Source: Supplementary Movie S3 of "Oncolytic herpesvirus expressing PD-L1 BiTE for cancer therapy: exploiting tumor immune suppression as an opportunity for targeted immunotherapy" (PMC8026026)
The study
The authors build a bispecific T cell engager (BiTE) designed to bind PD-L1 on target cells and CD3ε on T cells, encode it in an oncolytic herpes simplex virus (oHSV-1, G207 backbone), and test it on human tumour cells, macrophages and patient ascites samples.

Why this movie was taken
It is one of four coculture conditions (uninfected, parental virus, virus with scFv BiTE, virus with nanobody BiTE). Here the virus encodes the PD-L1 scFv BiTE, MOI 1. Single panel, brightfield plus fluorescence: DLD-1 human colorectal carcinoma cells (unlabelled), human monocyte-derived M2-like macrophages (red, CellTrace Far Red), autologous CD3+ T cells (blue, CellTrace Violet), added 3 h after infection. Green is NucView 530 caspase-3 substrate, reporting apoptosis; it is not the viral EGFP. 10x objective, stated as one image every 15 min over four days; no clock in the frames. The white bar is unlabelled; the matching figure states 1 mm, which looks large for these cells.

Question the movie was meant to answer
How do the three cell populations behave over time in this condition, and does caspase-3 signal appear, when, and in which cells?

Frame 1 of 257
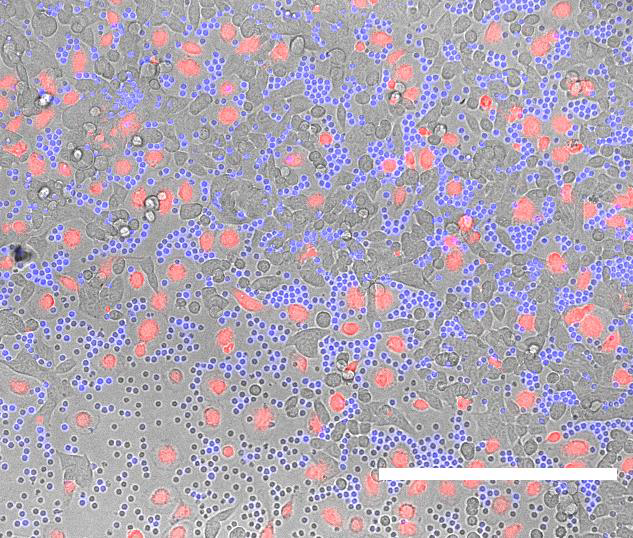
Three human cell types share this well: DLD-1 carcinoma cells infected with the oncolytic virus, M2-like macrophages, and T cells from the macrophage donor. G207 is attenuated so that it replicates mainly in tumour cells. Infected DLD-1 cells should therefore act as the factory, secreting a BiTE that ties CD3ε on any T cell to PD-L1 on a macrophage or tumour cell. Such bridging is known to trigger T cells whatever their receptor specificity, leading to perforin and granzyme release and caspase-3 activation in the target, which NucView would report. The virus can also kill DLD-1 cells directly, so macrophage death would be the more telling sign of BiTE action.

At the start the T cells look resting: small, round, uniform, and settled in the spaces between larger cells rather than clustered on them. Those that touch macrophages probably just landed there. CellTrace-labelled macrophages are mostly broad and well spread, and the unlabelled DLD-1 cells form adherent patches with polygonal or elongated outlines. A few refractile, rounded cells may be dividing, loosely attached or dying. I see no clear NucView signal, so apoptosis is not yet evident, and infection itself cannot be seen here. T cells look dimmer toward the sparse corner, probably from uneven illumination.

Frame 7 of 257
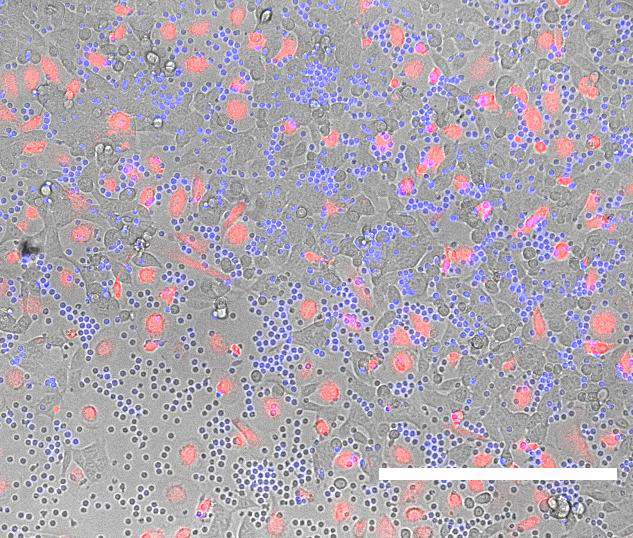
T cells and macrophages are already beginning to pair over these 90 minutes or so. Many macrophages go from broad discs to elongated or irregular shapes and move through the coculture, and the share of their labelled area overlapped by CellTrace Violet, the T-cell dye, rises from about 5% to 14%. In the parental-virus culture that share stays near 12% over the same frames, so chance landing or routine scavenging explains the rise poorly. T cells lying on and adhering to macrophages is the likelier reading; macrophages capturing T cells or dye-laden debris would look the same at this resolution.

BiTE bridging could be starting, since T cells were added 3 h after infection and some BiTE may already be secreted, but nothing here reports it. Most T cells still look resting: small, round and loosely packed between other cells, though some groups have dispersed or regrouped. DLD-1 cells remain attached, and some look flatter, giving a more continuous sheet. With no clear NucView signal, neither viral nor T-cell killing has visibly reached caspase-3 activation.

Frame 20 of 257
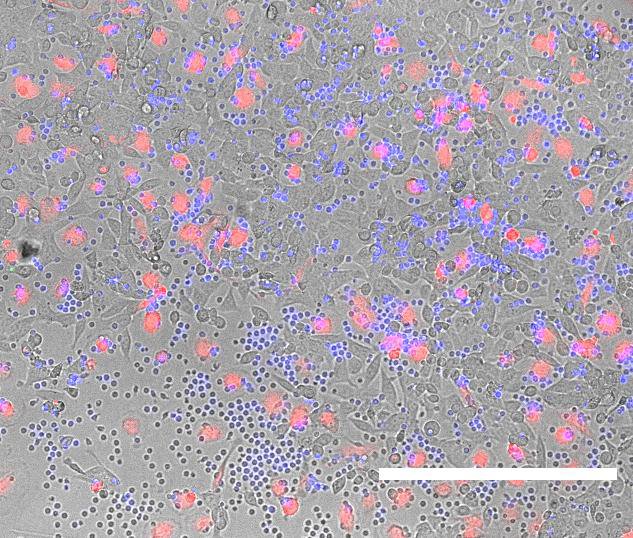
T cells are moving from passive settling to sustained contact with macrophages. Over roughly three hours, the loose T-cell sheets in the crowded region break into tight, irregular clumps. Many macrophages now have T cells studded over or around them, and several have drawn together into mixed clusters that last through the interval. The share of macrophage area overlapped by T-cell dye doubles, from about 14% to 29%, and individual T cells can be made out on some macrophages, so much of it is attached or overlying cells, without excluding some engulfment.

This coating looks like an effect of the encoded BiTE. The nanobody-BiTE culture reaches a similar overlap by the same frame, while the parental-virus culture stays near 11% with its T cells still in sheets, and the uninfected culture stays near 19%. Infected DLD-1 cells may therefore already secrete enough BiTE to bridge CD3ε to PD-L1, although one field per condition cannot show the bridge itself. In the sparse corner, where there are fewer partners, many T cells remain round and loosely packed.

Some DLD-1 cells look more spindly or rounded, perhaps from early viral effects or normal motility. No cell shows convincing NucView signal, so clustering precedes any detectable wave of apoptosis.

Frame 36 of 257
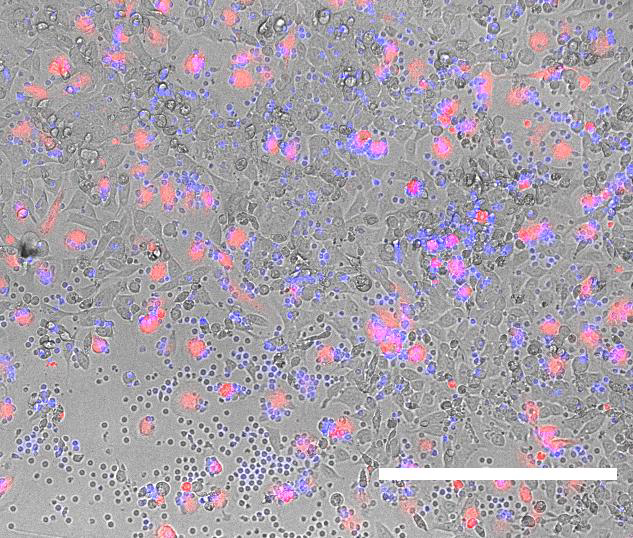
Infected DLD-1 cells are now losing their flat, spread form over about four hours. More become rounded, dark and granular, and many collect in small clumps across the layer, while neighbours stay flat or spindly. HSV-1 commonly rounds cells by disrupting their cytoskeleton and adhesion, and the timing, roughly half a day after infection, fits. However, the parental-virus culture still has a largely flat layer at this frame, so virus alone is unlikely to be the whole cause. Many rounded cells have no T cells attached, which does not exclude T-cell products: in another engager system, medium from engaged T cells rounds tumour cells through IFNγ and TNFα (PMC11967296).

T cells and macrophages also consolidate. One large aggregate tightens gradually, drawing in T cells, macrophages and rounded tumour cells, and T-cell rosettes now surround macrophages even near the sparse corner, where the resting sheet is loosening. Accumulating BiTE probably drives much of this, as the parental-virus culture shows little of it.

A few macrophages shrink to compact, intensely CellTrace-bright bodies, perhaps contracting or dying. Without sustained NucView signal, neither this nor the DLD-1 rounding can be called caspase-3-driven death.

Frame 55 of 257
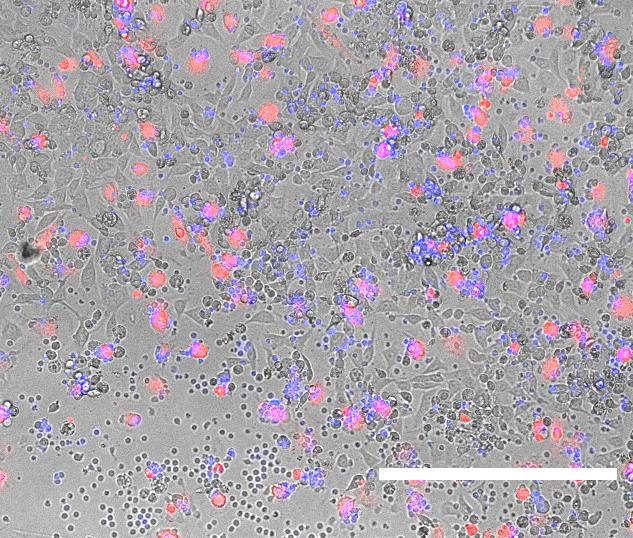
T cells and macrophages now form mobile clusters that part and merge over nearly five hours. The large aggregate stops tightening: a macrophage-rich group separates from its lower side, the remaining T-cell mass becomes compact and refractile, probably stacked in several layers, and a T-cell-coated macrophage then joins its far end. Such clustering is typical of T-cell activation and fits BiTE bridging, but does not prove it. In the sparse corner, the resting T-cell sheet keeps thinning as rosettes persist around macrophages, suggesting recruitment, though some cells may simply disperse.

DLD-1 rounding also spreads. Dark, granular cells gather in more clumps, including a broad patch with few T cells. That patch argues against killing by attached T cells there, but not against soluble T-cell products, and the parental-virus culture has far fewer such cells at this frame. Virus plus T-cell activation therefore fits better than virus alone. Many neighbours remain flat, so the damage is uneven or not yet advanced everywhere.

Most macrophages keep their CellTrace label, with more of them compact and T-cell-covered. NucView still shows no convincing signal, so contact and rounding continue to precede detectable caspase-3 activation.

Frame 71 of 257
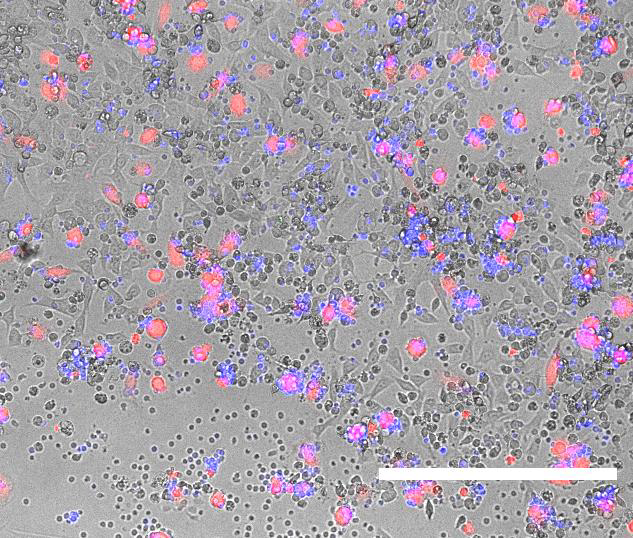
T cells and macrophages keep exchanging partners rather than building one stable aggregate. Over about four hours, the long mixed cluster breaks into a compact T-cell mass and separate macrophage-centred groups. Elsewhere, several neighbouring macrophages gather with T cells into a new dense cluster. This turnover suggests motile T cells making repeated contacts, which BiTE bridging could promote; macrophage migration and ordinary adhesion could also do so. More macrophages are compact and ringed by T cells, but they keep their CellTrace label, so lysis is not evident.

In the sparse corner, the packed T-cell islands loosen while many round cells remain nearby, which weakens my earlier suggestion that thinning there mainly meant recruitment.

DLD-1 rounding continues, with dark, granular cells spreading between flat or spindly survivors. Many lack attached T cells, so viral damage, soluble T-cell products or both must be acting at a distance from contact. The second probably matters, because the parental virus alone leaves its layer largely flat at this stage. NucView shows no sustained signal, leaving detectable caspase-3 activation behind both contact and rounding.

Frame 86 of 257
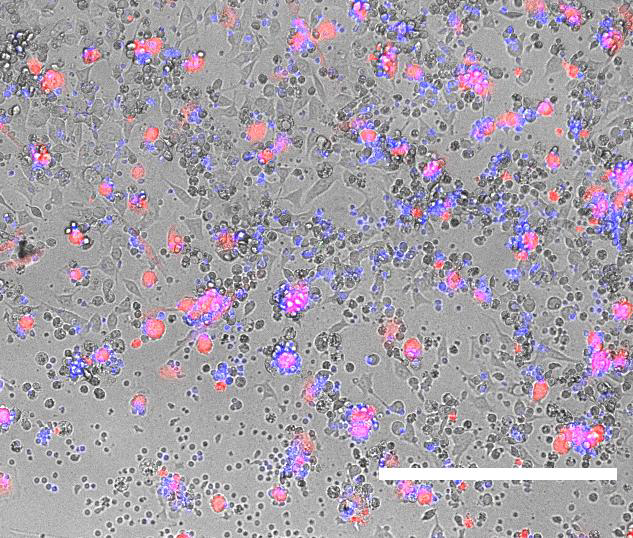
Macrophages now act as the more durable anchors, while T-cell-rich masses without an obvious macrophage core come and go. Over nearly four hours, two T-cell-coated macrophage groups below the centre of the culture merge into one dense cluster, and another central pair rounds up into a compact rosette. The large T-cell mass near the right side instead spreads out, regroups into a refractile pile, stretches into a band and loosens again. This refines my emphasis on partner exchange: macrophage-centred contacts can persist while other T cells move between groups. T-cell dye now overlaps about 46% of macrophage area, against 12% with the parental virus, whose macrophages stay mostly spread and uncoated. BiTE bridging to macrophage PD-L1 is therefore the likeliest anchor, probably reinforced by adhesion molecules and chemokines.

DLD-1 rounding continues, and wider bare gaps open between remaining flat or spindly cells as they retract and lose adhesion. The parental-virus layer shows much less of this, so T-cell activation probably adds to viral damage. Most clustered macrophages retain CellTrace, so they have not visibly lysed. NucView still shows no convincing signal, so neither prolonged contact nor tumour-cell rounding is yet accompanied by detectable caspase-3 activation.

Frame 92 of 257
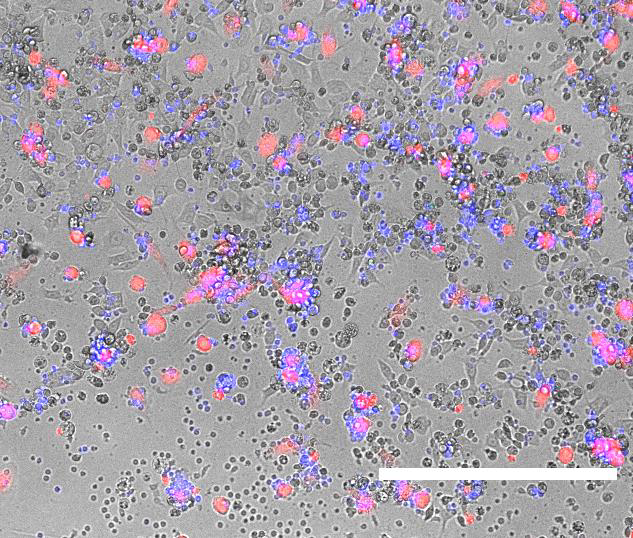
Macrophage-centred clusters recruit neighbours and reshape over about 90 minutes while T cells keep moving between them. Near the centre, a macrophage group stretches processes toward nearby macrophages, and T cells and rounded DLD-1 cells crowd in above it, extending toward the compact rosette beside it. The macrophages are therefore still actively migrating, with BiTE bridging, chemokines or attraction to damaged tumour cells all possible drivers. Below them, the group I described as merged now shows two distinct macrophage centres, so even these durable contacts can loosen. The large T-cell-rich mass at the right also thins into a narrower band, while T cells nearby regroup around other macrophages.

Rounded, granular DLD-1 cells still gather in clumps beside bare gaps, with no abrupt change in the pace of their detachment. A faint possible NucView speck appears late in one T-cell-covered macrophage cluster on the right, but it is too small to assign to a cell or distinguish from dye overlap. Most macrophages retain CellTrace, so I see no widespread apoptosis or lysis.

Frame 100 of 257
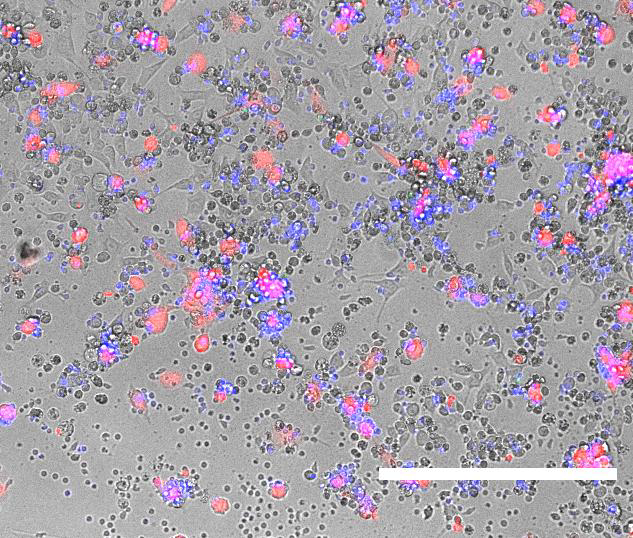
Macrophage-centred clusters now move as units, dock and part within two hours. Near the centre, the macrophage group that was reaching sideways joins the neighbouring rosette, then separates and becomes broader and rounder while the rosette stays compact. Of the two macrophage centres below, one travels up to the rosette with its T-cell coat and the other stays behind, so single macrophages can carry T cells between groups. BiTE bridging could supply this adhesion, though integrin contacts could too.

At the right, a very large macrophage–T-cell aggregate migrates in from outside the field and meets the thinning T-cell band. Nearer the centre, two T-cell-rich macrophage groups tighten among many rounded DLD-1 cells, probably dragging loosened tumour cells along.

Faint possible NucView specks appear in that tightening cluster and a few others. They may mark the first apoptotic cells, but their small size and crowded neighbours leave the cell type unclear. Most macrophages keep their CellTrace label.

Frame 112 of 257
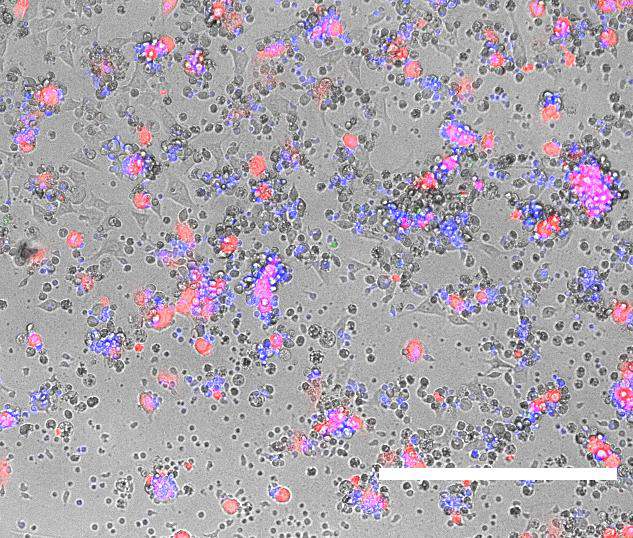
Macrophage–T-cell clusters are consolidating over about three hours, though their links still make and break. The aggregate that entered from outside the field compacts into a dense oval, with label from both cell types overlapping in its core and refractile T cells around it. T cells beside it stream into a curved band, then many gather around a smaller macrophage group below. The central rosette fuses with its lower T-cell-coated neighbour and stays fused, later elongating, whereas another macrophage group joins a chain, leaves and rejoins it. BiTE bridging combined with macrophage contractility could explain this, but activation-induced integrin adhesion could too.

Rounded DLD-1 cells increasingly ring macrophages, perhaps being gathered or scavenged, while flat survivors persist.

NucView now gives more credible apoptosis: besides flickering cluster specks, one small body outside the large clusters stays positive for roughly an hour. It lacks obvious macrophage label, so a DLD-1 cell, T cell or fragment is likelier. Macrophages largely retain CellTrace, giving no sign of widespread lysis.

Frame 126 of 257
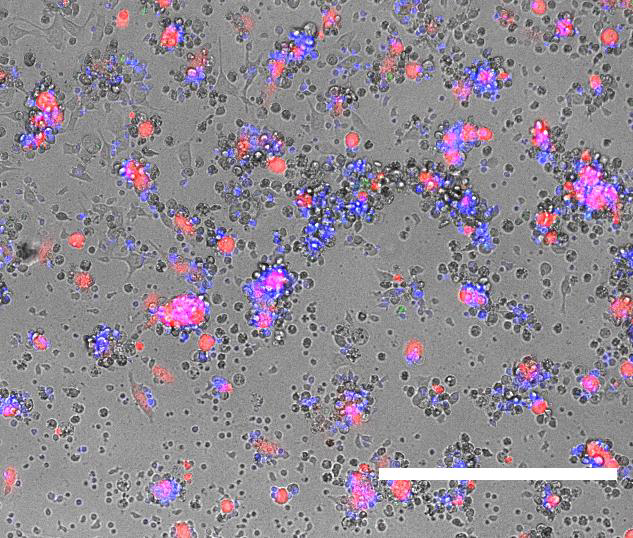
T cells and macrophages are gathering the loosened tumour layer into larger assemblies over about three and a half hours. The mixed cluster near the centre divides, with one T-cell-rich part breaking away. Both parts then extend and reconnect as a long arch of T cells, rounded DLD-1 cells and a few macrophages, leaving a wider bare area beneath. To the left of the central rosette, previously spread macrophages contract into a dense, T-cell-studded mass. The parental-virus culture builds no such assemblies and keeps much of its layer attached at this frame. BiTE bridging plus macrophage traction is therefore a likely cause, helped by a DLD-1 layer that virus and T-cell activity have together probably loosened.

NucView now marks more small bodies, still sparsely. One signal within the arch persists for roughly two hours; others appear below it among loose cells, at times overlapping T-cell dye. These could be dying T cells, or targets with T cells attached. Macrophages mostly keep CellTrace and stay motile, so most are evidently not lysed, while DLD-1 rounding still far exceeds detectable caspase-3 activation.

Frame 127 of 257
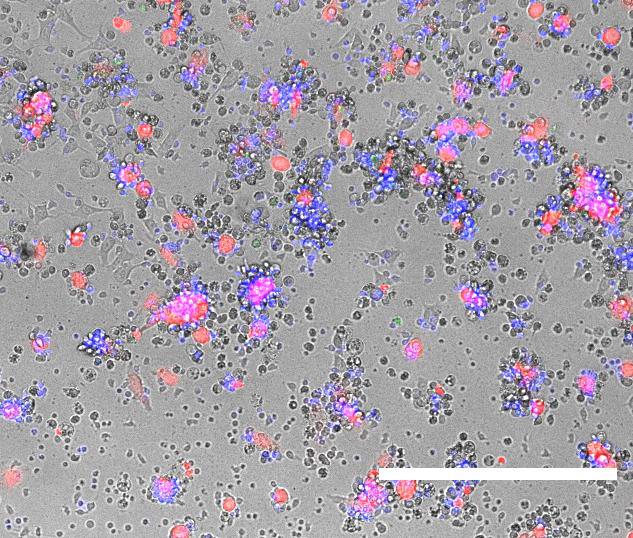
T cells and macrophages pull the long arch apart at its middle. The left limb contracts around its macrophage into a separate T-cell-rich mass, while the middle portion draws toward the right limb with its rounded DLD-1 cells. Competing macrophage traction and T-cell motility probably broke a weakly adherent bridge, which BiTE contacts did not hold. The central rosette also separates into a compact, T-cell-ringed core and a smaller macrophage below, so the fusion I described as lasting was reversible.

Clusters rearrange across the whole field in this single step, far more than neighbouring frames usually show. Some time may be missing from the recording, so this need not be a 15-minute burst of activity.

NucView remains sparse: a small signal stays with the middle portion, and a few others lie among loose cells. One faint speck overlaps a T-cell-covered macrophage, but could belong to an overlying cell. Most macrophages keep their CellTrace label, and flat DLD-1 survivors persist at the upper left.

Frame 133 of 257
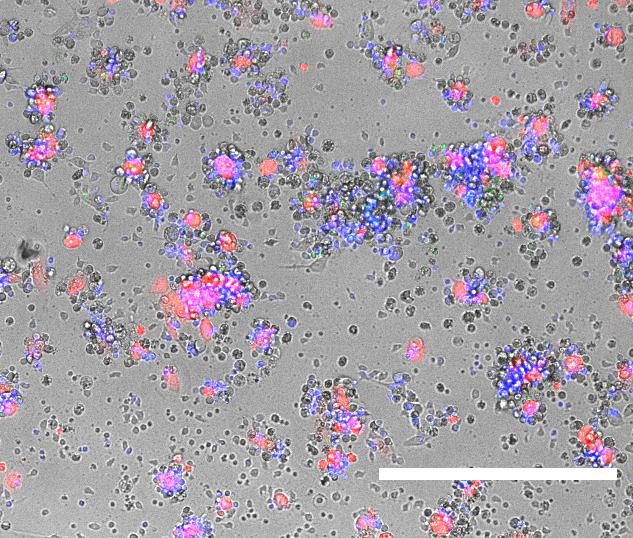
T cells and macrophages are re-forming the broken arch in a new arrangement. The left macrophage loses most of its T-cell coat while the middle mass enlarges, then T cells bridge the gap again and the two join as a broad aggregate with rounded DLD-1 cells. The right limb is instead drawn into a neighbouring macrophage group. The central rosette travels to the dense macrophage mass on its left and docks. BiTE contacts probably assist this traffic, but activation-induced adhesion remains possible. Two steps rearrange the cells as much as roughly four and ten ordinary steps, with normal steps between them, so images are probably missing and a few hours may be hidden here.

Most flat DLD-1 cells at the upper left have disappeared or rounded up, so even this late-surviving patch is losing adhesion. The parental-virus culture keeps many flat cells at this frame, which points to T-cell activity on top of viral damage.

NucView-positive bodies become more numerous among loose cells and within the aggregates. Several overlap T-cell dye, and a few overlap macrophage label. The latter could be the first apoptotic macrophages, or swallowed or overlying debris; most macrophages still retain CellTrace.

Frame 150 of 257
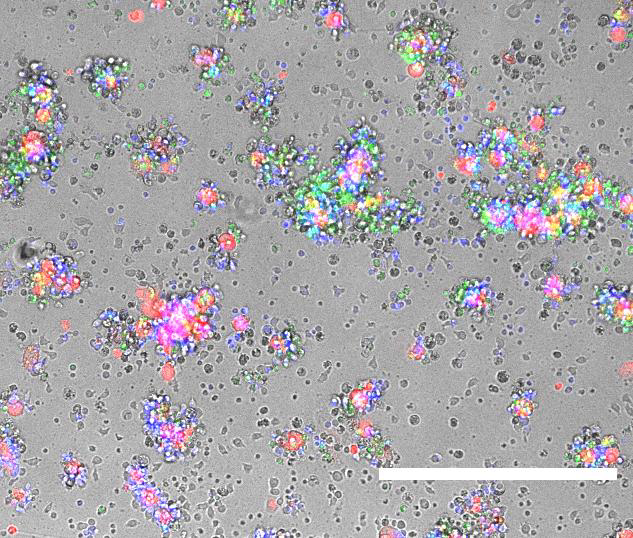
Apoptosis has become widespread inside the mixed clusters. NucView starts as scattered spots, rises slowly, then spreads through most clusters in the last quarter to third of the interval, reaching about 2.5% of the field. Several of those steps show jumps worth three to five ordinary ones, so the real rise probably took many hours and looks sharper than it was. Most isolated, rounded DLD-1 cells stay negative. The parental-virus culture, imaged for similarly long, has about a twentieth of this signal and no large clusters, and the uninfected culture has none. This favours BiTE-directed killing linked to close contact, probably through granzyme release, over viral rounding alone, although clusters also collect dying cells.

Much of the signal lies among rounded unlabelled cells and T cells. Some overlaps T-cell dye, so activation-induced T-cell death may contribute. More spots now overlap macrophage label, strengthening the case for macrophage apoptosis, although engulfed or overlying bodies remain possible. The dense macrophage mass on the left stays largely NucView-poor, and most macrophages retain CellTrace, though total label begins to fall at the end.

Clusters still move while signal rises: a T-cell-ringed macrophage joins the central aggregate, which links briefly with its right-hand neighbours before they separate into two compact, NucView-rich assemblies.

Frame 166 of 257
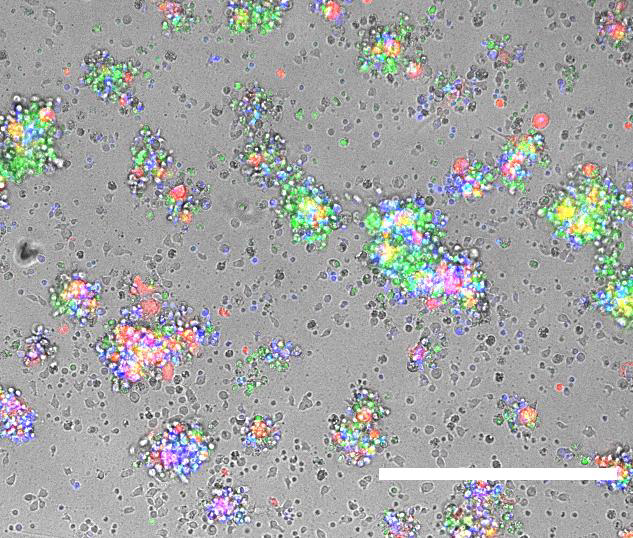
Macrophages are now losing label as apoptosis deepens in the clusters, which stay mechanically active, so many cells in them must still be alive. Over at least four hours, the right-hand assembly splits: one macrophage-rich part leaves, picks up smaller T-cell-coated groups and links to the central aggregate through rounded cells. In the last few frames this bridge contracts, apparently drawing over much of the central mass and leaving a smaller NucView-rich cluster behind.

CellTrace-labelled macrophage area falls by about a fifth here, and free, NucView-negative macrophages become fewer, whereas the parental-virus culture shows no matching drop. NucView overlaps macrophage label in a growing share of the remaining right-hand cluster's core, and spots appear in the dense macrophage mass I called NucView-poor. Macrophage apoptosis is therefore more likely, though engulfed dying cells remain possible and overlapping signals hide some label. Autologous T cells are known to kill M2-like macrophages when an engager bridges them (PMC6873687). A round macrophage nearby, free of T cells, keeps its label and stays NucView-negative, fitting contact-dependent killing, as do mostly negative isolated DLD-1 cells.

Contact alone is not enough, however: two T-cell-rich macrophage groups at the lower left merge yet show little NucView, perhaps because local BiTE, PD-L1 or T-cell activation differs.

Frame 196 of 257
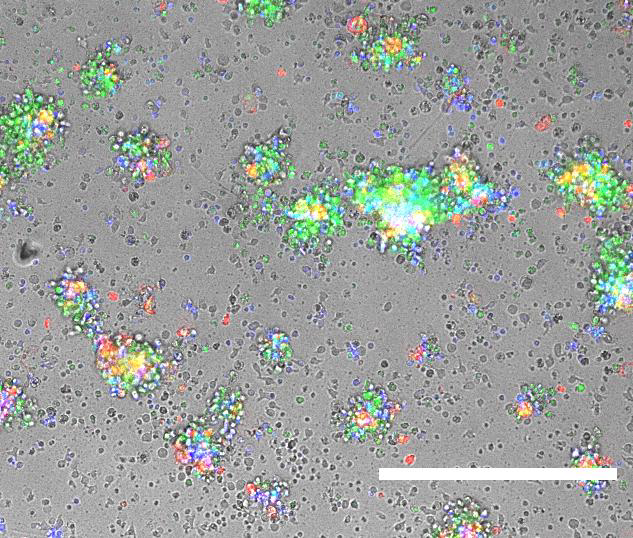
T cells and macrophages pull the central aggregate into a much denser mass over at least seven and a half hours, as macrophages dwindle. The mass first stretches into a bent chain, then collapses and stays compact; images seem to be missing around the collapse, so it may have been less abrupt than it looks. NucView and T-cell dye overlap heavily there, but stacked cells add up their signals, so the brightness overstates new death. Two T-cell-coated macrophage groups to its right later merge and dock onto it.

Macrophage-labelled area falls by nearly another third, mostly before the middle of the interval, to about half its level before the NucView wave, and hardly any large free macrophages remain. Some label is masked where signals coincide, but macrophage death is the simplest reading. The dense macrophage mass on the left also rounds up, with NucView overlapping much of its core. Together with spreading signal in the lower-left groups, this suggests those clusters were delayed rather than resistant, perhaps because BiTE or T-cell activation built up later.

The free macrophage I used as a healthy comparison abruptly shrinks into a granular, irregular body without obvious NucView or a T-cell coat. That weakens my contact-dependence argument: caspase-independent death, viral or cytokine toxicity, or simple contraction are possible. Isolated DLD-1 cells remain mostly NucView-negative.

